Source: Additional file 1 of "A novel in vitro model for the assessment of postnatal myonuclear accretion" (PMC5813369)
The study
The authors set up a cell culture model of postnatal muscle formation, in which undifferentiated C2C12 myoblasts (mouse muscle precursor cells) are added to multinucleated myotubes made by differentiating C2C12 cells for 5 days. They use it to study how the two cell types interact and how this is regulated.

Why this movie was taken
It is the basic live view of the untreated co-culture, before staining or reporter assays; no drug or growth factor is mentioned for it. Single panel, greyscale transmitted-light view, with no fluorescent marker visible, so myoblasts and myotubes must be told apart by shape alone. Myoblasts are normally added at 5000 cells per square cm. The printed clock gives days and h:mm after the start of co-culture, from day 0, 0:00 to day 2, 0:00 (48 h); about 289 distinct frames suggests roughly 10 min per frame (inferred). Scale bar 300 µm.

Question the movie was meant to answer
How do individual myoblasts move and behave in relation to the existing myotubes over two days, and does either cell type change?

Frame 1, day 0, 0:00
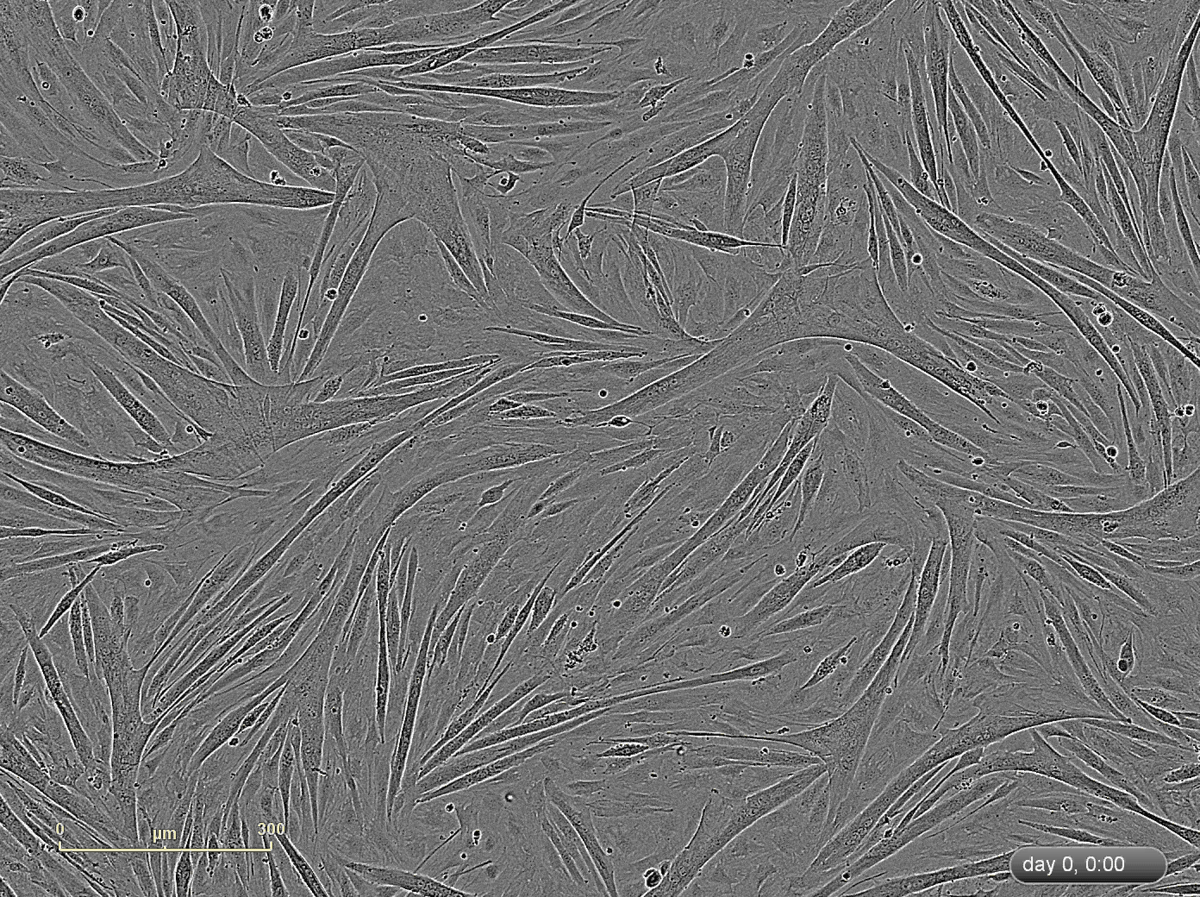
This culture starts as an established layer of muscle: multinucleated myotubes, formed when C2C12 cells left the cell cycle and fused over five days, with unfused mononucleated cells in between. Undifferentiated myoblasts are about to share it. In postnatal muscle, satellite-cell-derived myoblasts migrate to fibres, adhere, and merge membranes through fusogens such as Myomaker and Myomerger, donating nuclei that support growth. The experiment asks whether added myoblasts do the same here, or instead divide, fuse with one another, or ignore the myotubes.

The myotubes are mature in form but uneven. Some are slender tubes several hundred micrometres long; others are broad and branched, with several arms meeting in a flattened, granular centre, probably where earlier myotubes fused. Neighbours lie parallel in local bundles, as crowded elongated cells tend to. Between them sit short spindle cells and thin, flat cells that fill the gaps.

At 5000 per square cm, roughly 110 added myoblasts should lie in this field, yet fewer than ten compact, round cells are in focus. The added cells have therefore mostly not landed yet, and the spindle and flat cells are probably residents: small myocytes or reserve cells that never fused. The few rounded, refractile bodies could be early arrivals or dying cells. Movement, division and fusion can be judged only from later frames.

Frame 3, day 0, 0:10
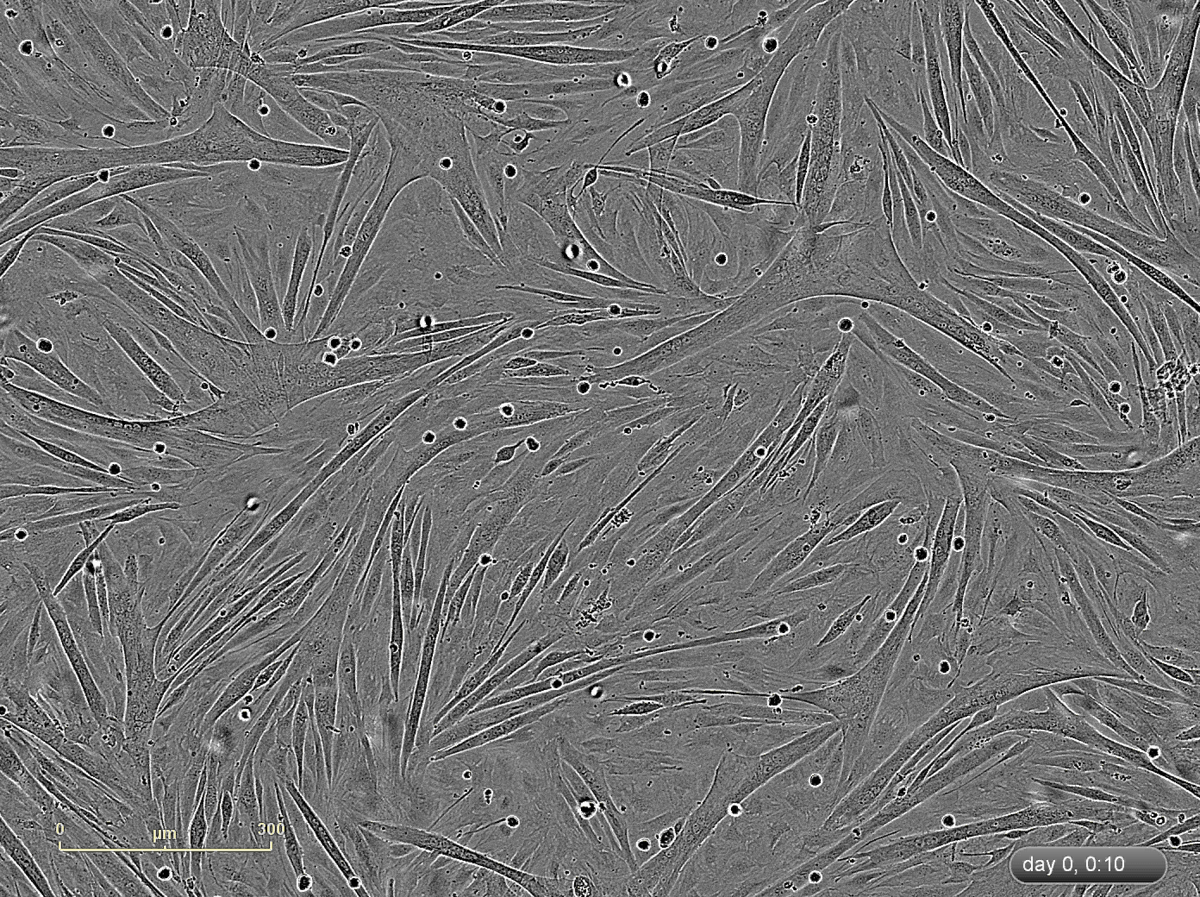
The added myoblasts arrive in this interval: the culture is nearly unchanged at 0:05, then by 0:10 almost fifty round, refractile cells about 15–20 µm across are scattered over it, too suddenly for division or rounding of resident cells. That is still fewer than half of the roughly 110 expected, and blurred shadows show that others are still sinking above the focal plane. One clump sits among the myotubes.

The newcomers are spherical probably because detachment for seeding stripped their integrin contacts and collapsed their actin cables; none has visibly spread. Cells rest on myotubes and in gaps alike, so present contact reflects sedimentation, not migration or recognition. Myotubes keep their shape; the shift of the whole field is probably plate handling. This gives a useful baseline: round cells now mark the added population until they spread.

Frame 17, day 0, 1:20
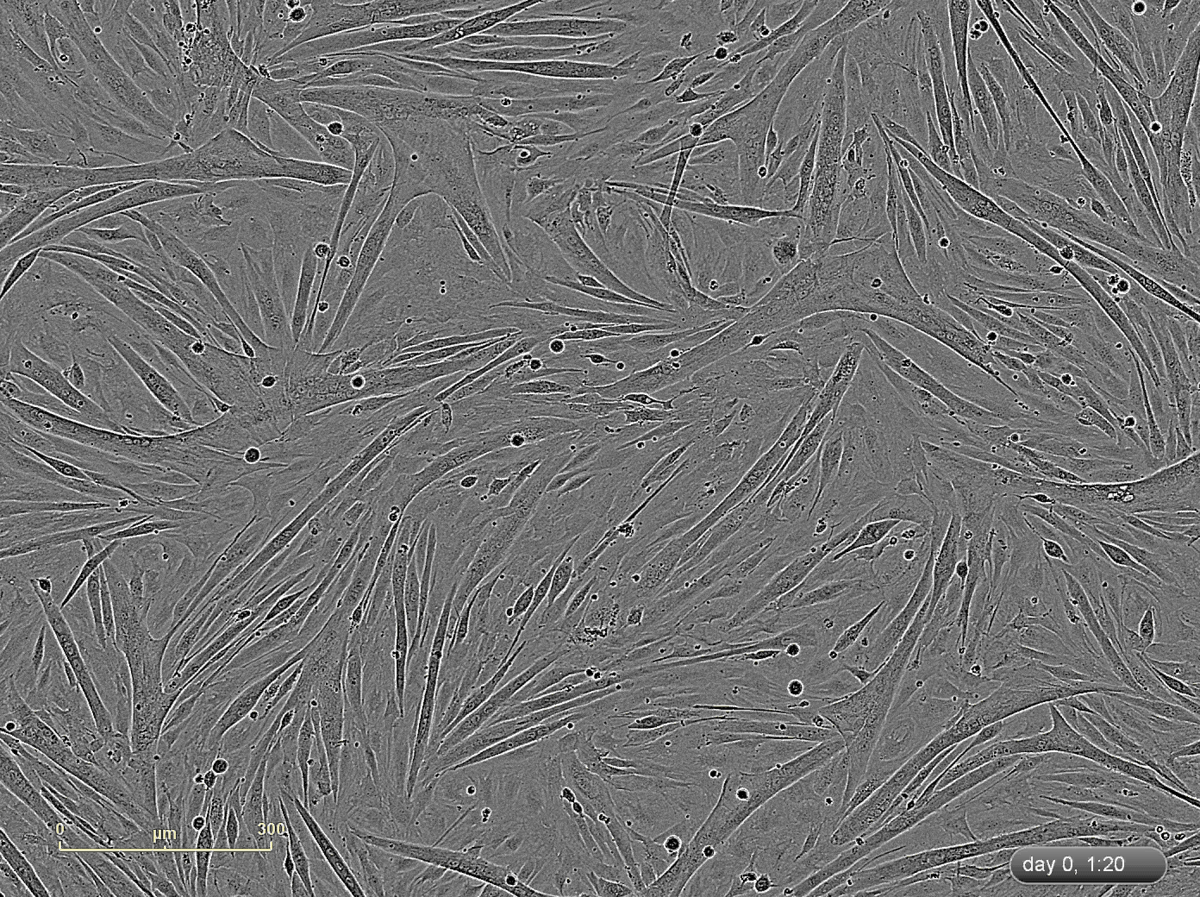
The myoblasts finish settling, then most attach and spread rapidly. About 145 round cells lie in the field at 0:15–0:20, somewhat more than the nominal seeding density predicts. By 0:35 only about 50 are still round, as individual spheres flatten into pale ovals or sharpen into angular, bipolar cells, and by 1:20 about 30 remain. Small spindles now sit among the myotubes, especially in the upper-centre gaps. New integrin contacts with matrix and neighbours probably drive actin-based protrusion. This loss of round cells in about 15 minutes is better explained by spreading than by fusion, which normally follows hours of adhesion and differentiation, though some loose cells could have moved away. Spread myoblasts now resemble resident myocytes, so roundness no longer marks the added population.

One newcomer is unusual: a sphere about 30 µm across, twice the usual diameter, lands beside the branched myotube at 0:15 and flattens into a granular disc by 1:20. It could be a compact clump or a giant, possibly polyploid, myoblast. Shape also reverses: one spread cell beside a myotube bundle contracts to a sphere by 1:20, perhaps rounding for mitosis, but no division is visible yet. The myotubes hold their form, so the landing of the myoblasts does not by itself disturb them.

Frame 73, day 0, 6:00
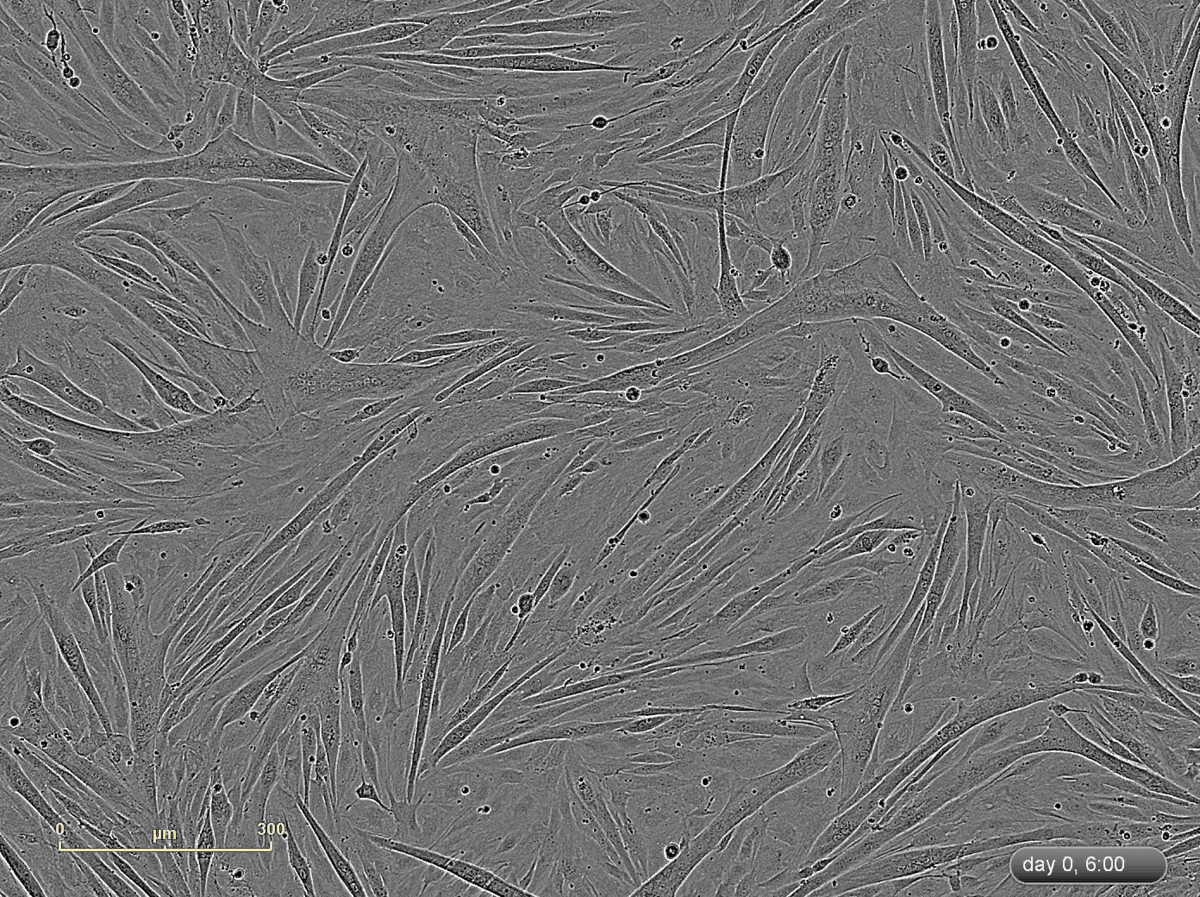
The spread myoblasts have entered mitosis, while the myotubes pull themselves into tauter shapes. From about 1:40 on, more than 25 mononucleated cells across the field round up, some showing a dark band like a metaphase plate, cleave into two touching spheres, and flatten again. The whole sequence takes roughly an hour, with daughters often pale and spread within half an hour of cleavage. The start of divisions so soon after plating suggests that many added myoblasts arrived already deep in the cell cycle, although resident reserve cells could contribute. In the upper-centre gaps, other dark, angular newcomers lose contrast and become paler spindles more nearly parallel to neighbouring myotubes, which fits flattening and contact guidance. No merger with a myotube is visible.

The myotubes do not divide; they remodel. The large branched one right of centre draws in thin sheets along its upper edge, and a kinked, slender tube to its left straightens into a tight strand. Actomyosin tension and loss of weak adhesions probably drive both. In the upper right, a thin, strand-like tube thickens and by 5:20 ends in a free taper, as if it had let go of the broader tube beside it. Next to the branched myotube, the giant granular cell contracts into a dense body tethered by a stalk, perhaps retracting or dying.

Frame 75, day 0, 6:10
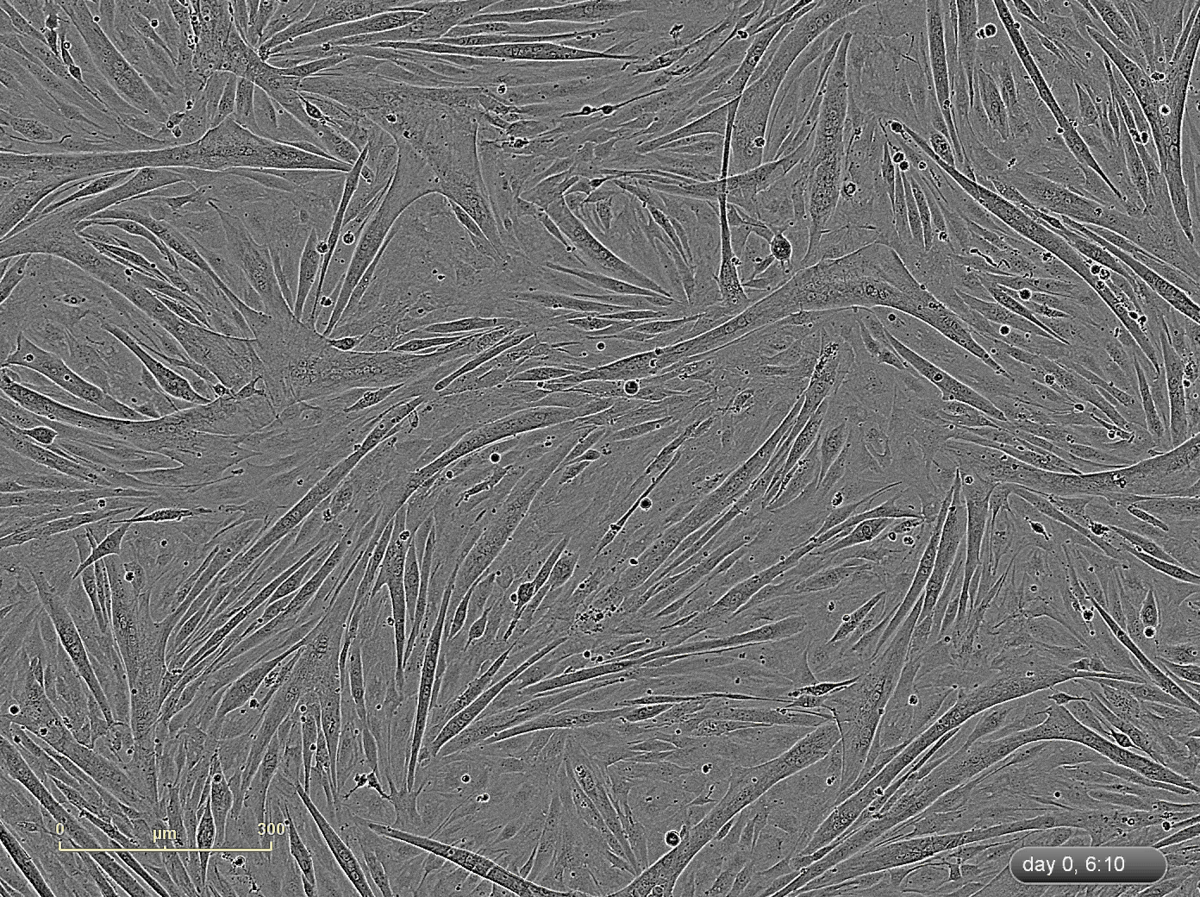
Divisions continue at a high rate among myotubes whose shape stays essentially unchanged: in these 10 minutes alone at least four unfused cells cleave. Just below the large branched myotube, a dark, rounded cell held by thin fibres becomes two adjoining round bodies at 6:05. By 6:10 they have flattened into a pair of pale, short cells, as expected when daughters re-adhere after cytokinesis, although this is strikingly quick. In the upper-centre gap, a round cell splits by 6:05 and its daughters separate along the local cell axis, close to another cell that was already two-lobed at 6:00. Retraction fibres left by a rounding cell, plus crowding by its neighbours, probably orient such divisions. Near the upper tip of the long myotube at right, a sphere becomes a touching pair at 6:10, and a further cell splits at far upper left.

Many round cells at this stage are therefore mitotic, rather than unspread or dying. They are probably added myoblasts still in the cell cycle, though resident reserve cells re-entering it cannot be excluded. Each division doubles the cells that could later fuse with a myotube, but for now contact with myotubes is not stopping proliferation. The stalked granular body persists undivided, and no fusion is visible.

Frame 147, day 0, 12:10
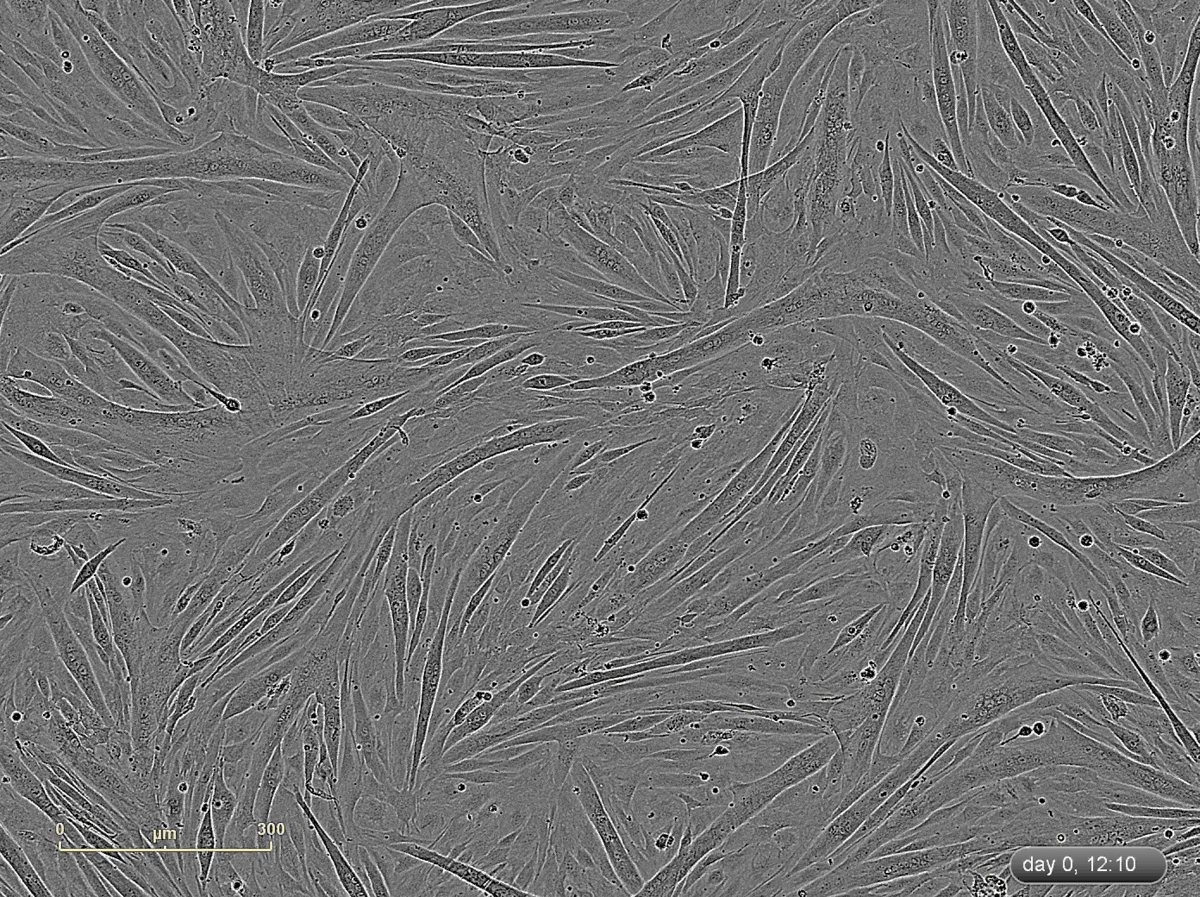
Proliferation of the unfused cells is at its height, while the myotubes remodel slowly. More than 40 mononucleated cells across the field round up, cleave and re-spread over these six hours, about seven an hour, in gaps and alongside myotubes alike. With about 145 cells settled at the start, a large share of the added myoblasts has probably now divided once. In primary myoblasts, cells that have switched on myogenin divide at most once more, whereas myogenin-negative ones keep cycling (PMC7890983); shape cannot tell which kind divides here.

The branched myotube keeps its thin upper sheet through much of this interval, then draws it in, so its edge becomes a smooth arc by 12:10. This slow retraction fits actomyosin tension pulling against weak adhesions. Near lower right, an arched myotube instead looks broader and more granular, perhaps flattening or joining a neighbour, but its borders are too indistinct to show fusion.

The stalked body loosens by 8:10 and is gone by 9:10, so it may have re-spread or detached. Below the branched myotube, a flat cell contracts into a compact oval and stays so for hours, too long for ordinary mitosis. Beside the long right-hand myotube, a spindle rounds up by 12:05 and throws out refractile blebs at 12:10, as cells do in cytokinesis or early apoptosis. No spindle can be seen merging with a myotube.

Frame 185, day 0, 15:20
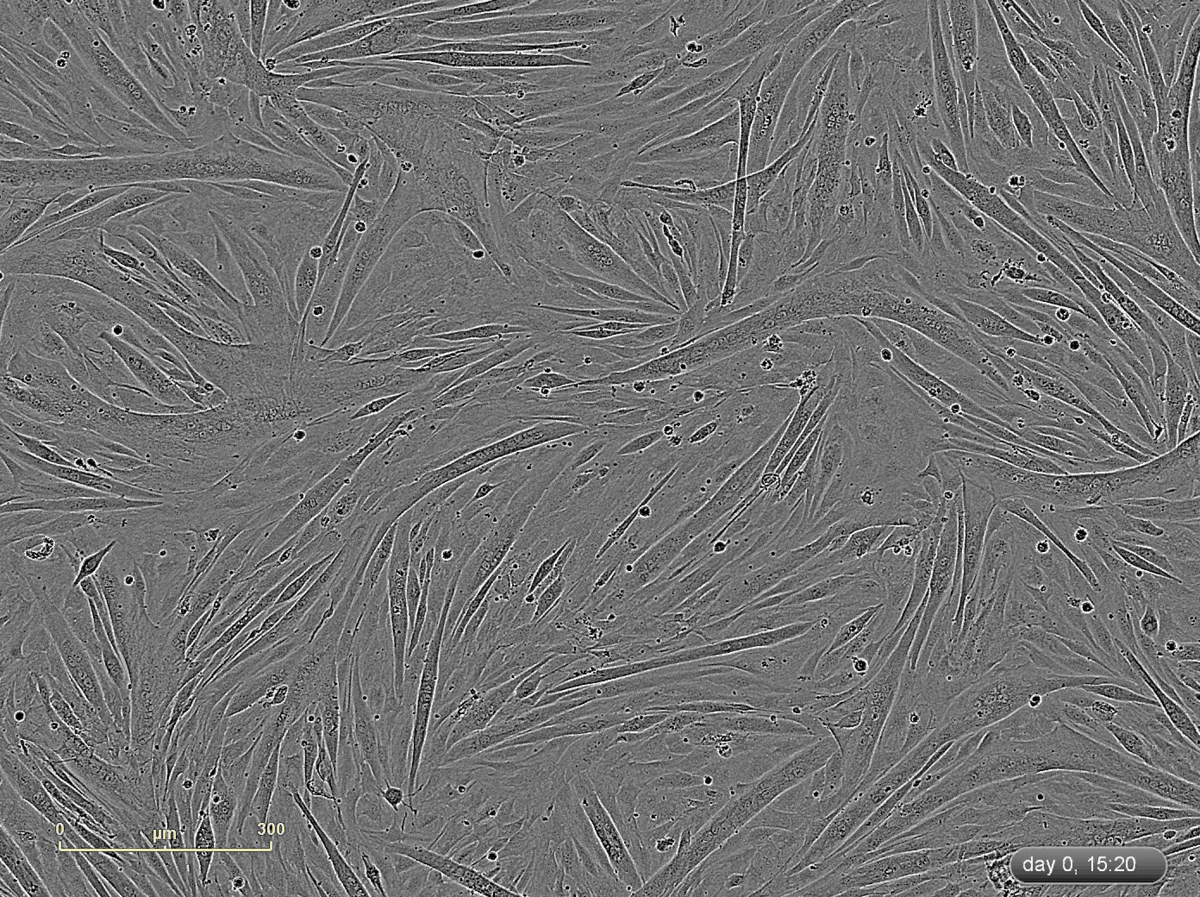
Unfused cells keep cycling, but more slowly, while the myotubes adjust their tips. About seven or eight divisions are visible in these three hours, against about seven an hour before. In the gap along the branched myotube's upper edge, a compact dark cell stands out at 13:15, splits by about 13:35, and has disappeared by 14:15, leaving only pale, flat cells: mitosis and daughter re-spreading within about an hour. The blebbing cell beside the long right-hand myotube also proves to be dividing rather than dying, because it shows two dark bodies at 12:15 that flatten out by about 12:40. At 15:20 a rounded cell on radiating fibres, far to the lower left, may be entering division. The fall in rate suggests that many daughters are leaving the cycle or lengthening G1, as differentiating myoblasts do, although crowding could also slow them.

Below the branched myotube, the long-lived oval narrows to a crescent by 13:15, shifts position by 14:55 and is lost by 15:20, so it was more likely a dying cell that detached than a mitotic one.

The upper tip of the long right-hand myotube withdraws tens of micrometres and blunts, while a tapered tube beneath the branched one extends to its edge. Adhesion turnover and contractility probably drive both. Such contact could precede fusion, but the boundary persists and no myoblast visibly merges.

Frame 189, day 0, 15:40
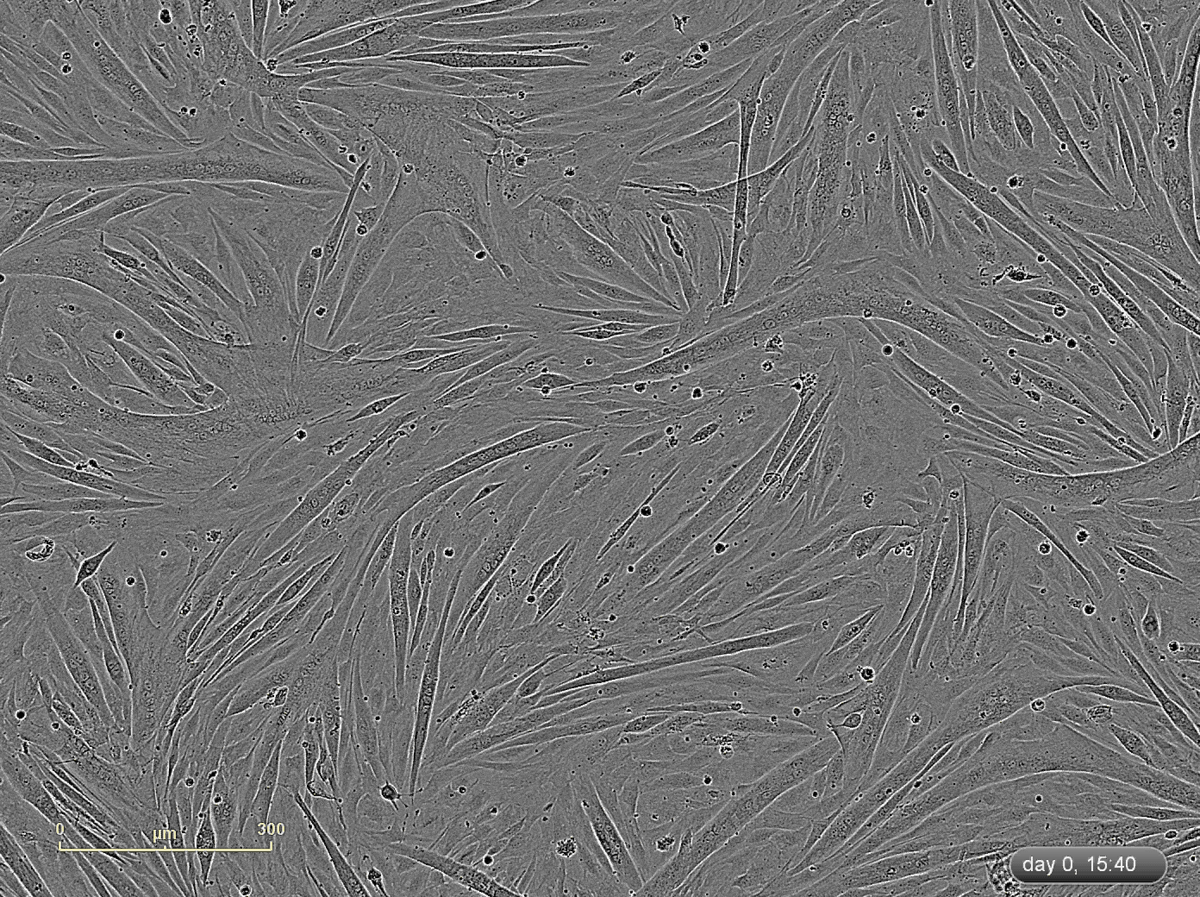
The culture is nearly steady over these 20 minutes, as expected if myotubes remodel by slow turnover of adhesions and cytoskeleton. The branched myotube, the long tube beside it and the tapered tube beneath it keep their outlines, and the boundary where the latter two meet persists, so contact has not progressed to visible fusion. The brief shift of the whole field at 15:30 reverses and is not migration.

The unfused cells show only small changes. The rounded cell on radiating fibres at lower left stays compact and becomes more refractile, but it has not split. That remains compatible with mitosis, which can last longer than this interval, but contraction before death is equally possible. A rough, granular round body becomes conspicuous in the lower gap between myotubes, perhaps a rounding or blebbing cell, or debris that has settled. Most round cells resting against myotubes keep both position and shape, so lasting contact alone does not show that they are fusing.

